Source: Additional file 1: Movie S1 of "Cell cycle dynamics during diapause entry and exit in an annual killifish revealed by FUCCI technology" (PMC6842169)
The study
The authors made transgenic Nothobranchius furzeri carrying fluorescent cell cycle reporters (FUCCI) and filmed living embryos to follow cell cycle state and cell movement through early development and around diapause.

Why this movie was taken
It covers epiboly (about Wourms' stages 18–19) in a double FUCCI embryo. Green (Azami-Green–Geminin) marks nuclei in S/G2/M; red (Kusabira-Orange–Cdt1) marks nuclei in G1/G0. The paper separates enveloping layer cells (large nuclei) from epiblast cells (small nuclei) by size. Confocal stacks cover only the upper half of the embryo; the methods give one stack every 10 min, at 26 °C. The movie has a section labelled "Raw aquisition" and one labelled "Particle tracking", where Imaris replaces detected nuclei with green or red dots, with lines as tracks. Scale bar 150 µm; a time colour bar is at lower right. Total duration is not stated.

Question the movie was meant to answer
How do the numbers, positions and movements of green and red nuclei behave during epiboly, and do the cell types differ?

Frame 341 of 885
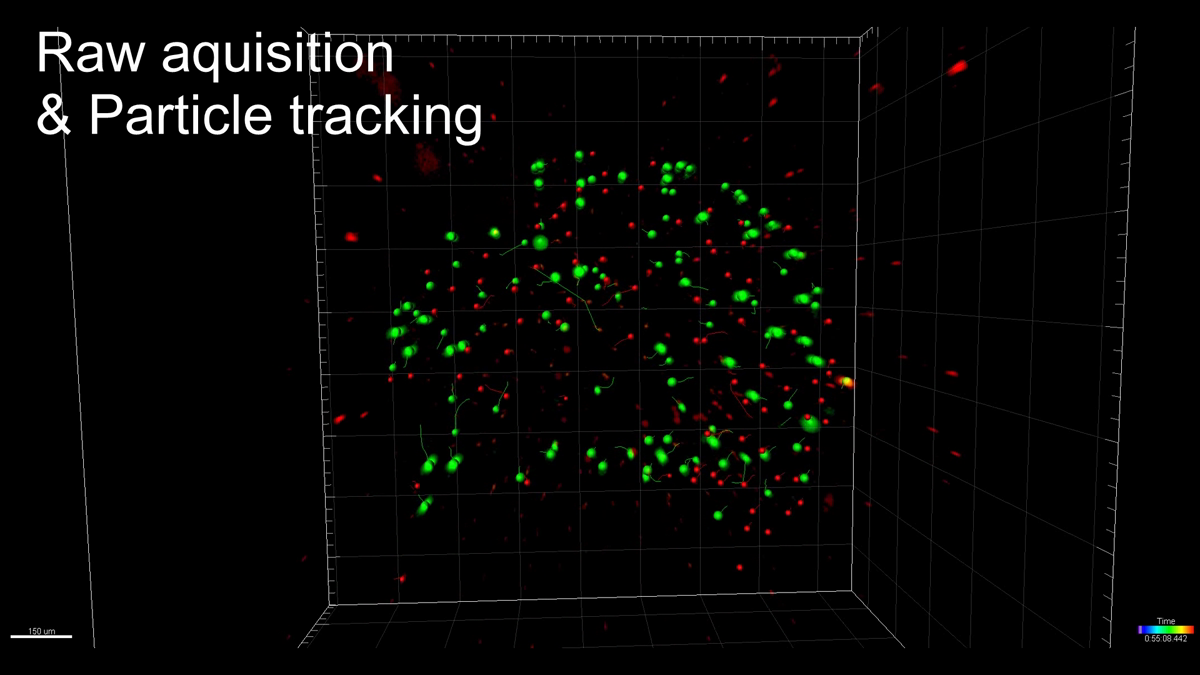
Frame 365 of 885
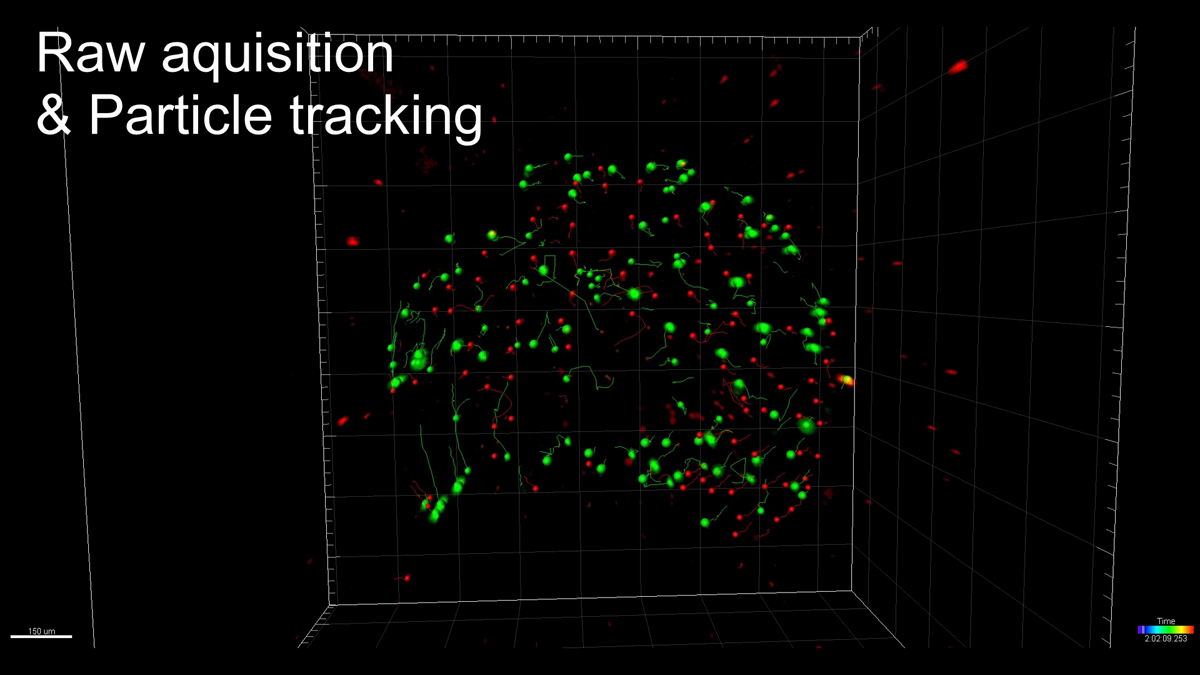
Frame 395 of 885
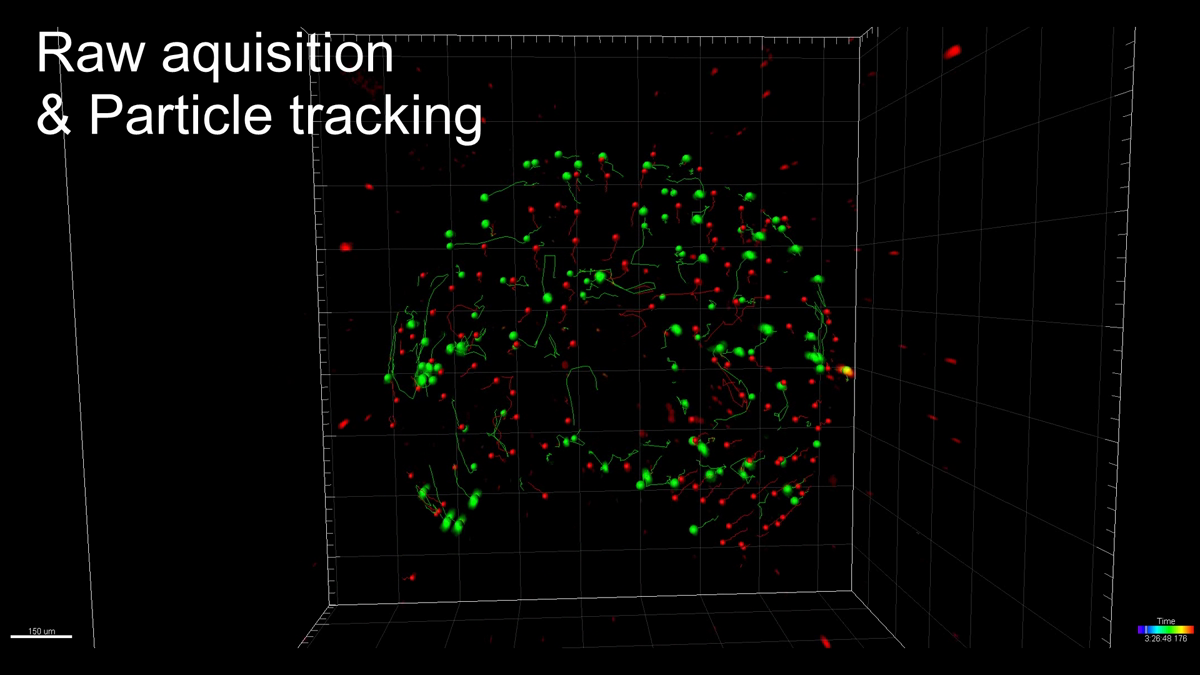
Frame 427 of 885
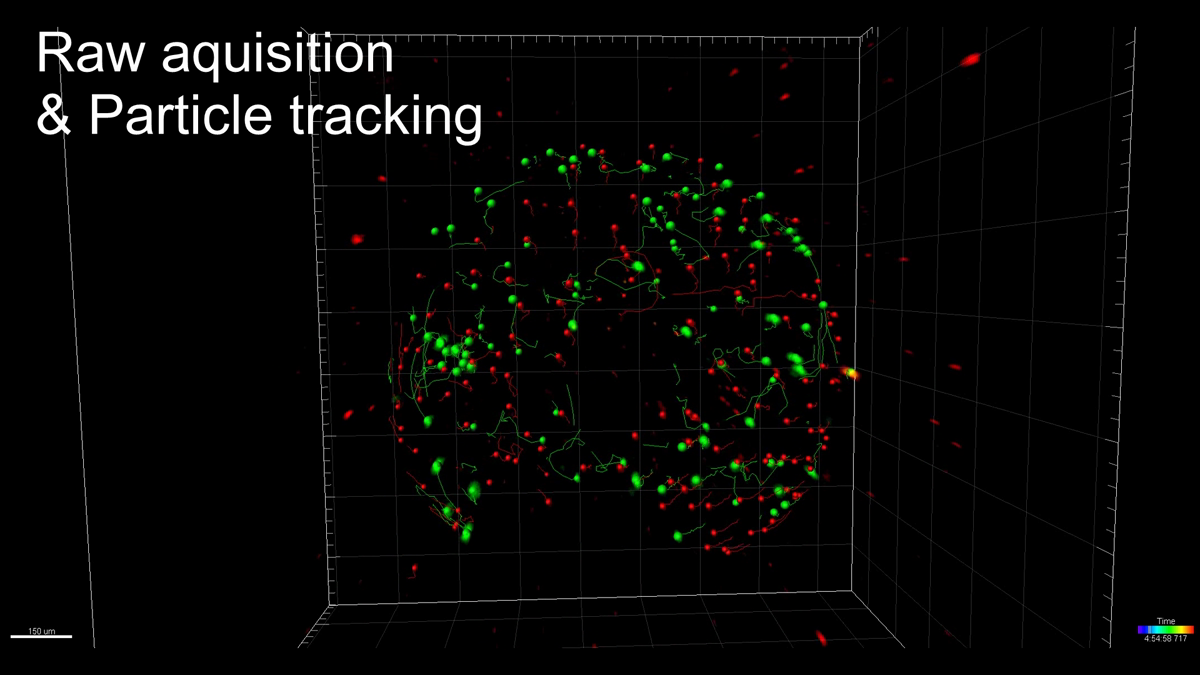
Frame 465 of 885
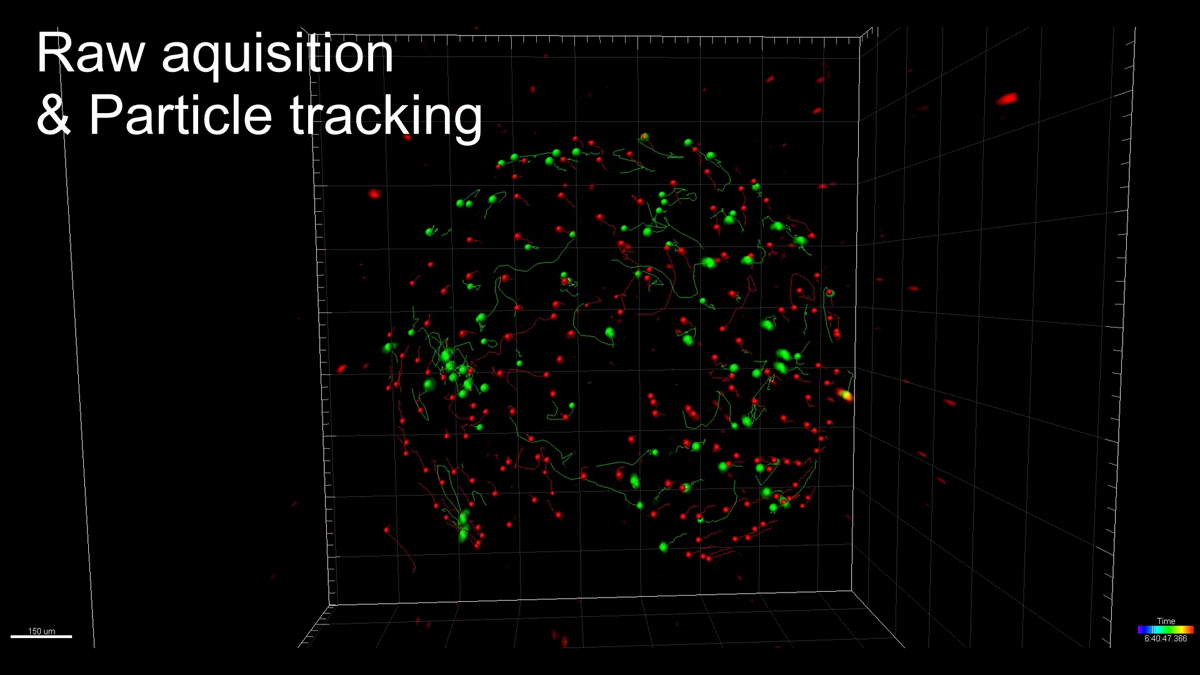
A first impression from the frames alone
A swollen nucleus seems to give several Geminin-positive bodies just where a persistent cluster forms. Seen: a large nucleus becomes broad and lobed (362-365) and elongates (380). By 395 several tightly packed Geminin-positive bodies occupy the site, and by 427 about ten nuclei are grouped there. Known: a normal division clears Geminin, so daughters should start Geminin-negative. Inference: retained Geminin would fit nuclear fragmentation, multipolar or failed mitosis, or premature nuclear re-formation before APC/C activation. Neighbours also converge here, so crowding and dot placement on a lobed blur could produce part of the effect.

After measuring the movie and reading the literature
One nucleus dims and spreads while neighbours crowd
In one killifish embryo, a green-labelled nucleus that seemed to break into a cluster really does spread into a larger, dimmer glow, as do a few other cells, but the cluster can be accounted for mainly by separate neighbours moving in, and what causes the spreading was not tested.

The tests that would settle this could not be run: there are no z-stacks, no DNA or membrane marker and no timed normal division, and my tracking broke in the merger (9 of 14 end dots start late). What follows concerns one embryo.

A green nucleus on the left flank was reported to swell, become lobed and give several Geminin-positive bodies where a cluster forms. The movie shows the same recording without dots and with dots alone, so the appearance can be checked.

The swelling is real. Between 1:16 and 1:44 nucleus N broadens from 161 to 211 pixels and its mean falls from 145 to 119. Its bright core dims while a neighbour's does not. Its sum does not fall, but it starts saturated and a dim lobe joins its edge, so conserved content is not proved.

The splitting is not shown. A bright neighbour, X, joins at 1:54 and another, Y, at 2:22; blob area and sum jump each time, and the "elongated" nucleus is these three in a row. Of five bodies at 3:21, two are X and Y; three are dim and of unproved origin. Flank dots number 12-13 before and 13-15 after, while crowding rises from 3-4 to 5-7. That favours convergence. The small late rise and N's bilobed look leave room for one nucleus giving two green products.

Five other broad dim bodies were examined, chosen by eye. A clean change from a compact nucleus is seen in three; E2's falls where image noise changes, and E3 was broad already. Four fade or nearly fade after about 1 to 4.5 h, with no green daughters noticed; red or dark daughters were not searched for systematically. E4 is irregular and mobile and ends as a small green spot with red signal. Summed signal falls at onset in E4 and E5, against simple redistribution. General fading of green may add to the slow loss.

Geminin spreads through the cell when the nuclear envelope breaks down (established knowledge). A long or arrested mitosis would fit, but so would nuclear rupture, damage or cell death; cause is inference only.

The source paper's Fig. 4 shows stills of this movie and counts only. The passages read and searched do not mention dispersed Geminin. No other paper was opened, and two searches are a weak novelty test.

Verdict: mostly convergence, over a real change in N whose cause is untested.

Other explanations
A. N gives two or more Geminin-positive bodies (fragmentation, multipolar or failed mitosis): about 15-20%. For: bilobed at f57-65, two smaller dim bodies beside its site at f75, small late rise in dots. Against: candidate inputs equal bodies out, 2 of 5 are neighbours.
B. Overlap only, no change in N: about 15%. For: lobe d0 joins at onset. Against: a projection would keep N's own bright core, which dims.
C. Defocus or depth: about 10%. For: no z-data. Against: neighbours stay sharp, edges of E2, E3, E5, E7 are sharp.
D. Dying cells or scanning damage: about 25% as cause of the broad state. For: slow fade to nothing or a residue in 4 of 5. Against: no breakup into debris seen; E4 keeps moving.
E. Dots placed on a lobed blur: true in part; a second dot appears on N at 681-683.
F. Normal mitosis with unlabelled daughters: open. Geminin spreading and later loss are expected (established knowledge); 1-4.5 h seems long, but no normal division was timed here.
G. Bleaching: summed green falls 1.59M->0.62M over the pass, so it may contribute to slow fading; it does not explain a sudden broadening.

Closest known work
Nearest paper opened: only the source, PMC6842169 (in part). Same: this movie, falling green count. Differs: no description of broad dim Geminin bodies, their duration, or this cluster. Not opened, seen only as search entries: PMC4177712 (cleavage rates in annual killifish; earlier stage), PMC9641140 (FUCCI in C. elegans embryos; gap phases), PMC10355831 (nuclear envelope breakdown in C. elegans). What is left as possibly new is only the repeated, 1-4.5 h broad Geminin state in this one killifish embryo; Geminin spreading after envelope breakdown is established knowledge. Two searches are a weak test of novelty.

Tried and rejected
Dots as the whole explanation: rejected, swelling is in the dot-free pass. Red signal inside N as a Cdt1 switch: judged a separate red nucleus, visible before overlap. Red in E4 at f87-95 was not resolved as overlap or a switch. Automatic ancestry: failed in the merger, 9 of 14 end dots start late. The intensity run lost E4 at several time points, and its output was cut during E5 and before E7 and the bright control nucleus, so these have gallery evidence only. Long-lived small dim discs at lower right and other detector hits, for example (779,399) at f221 and (466,364) at f101, were not classified.

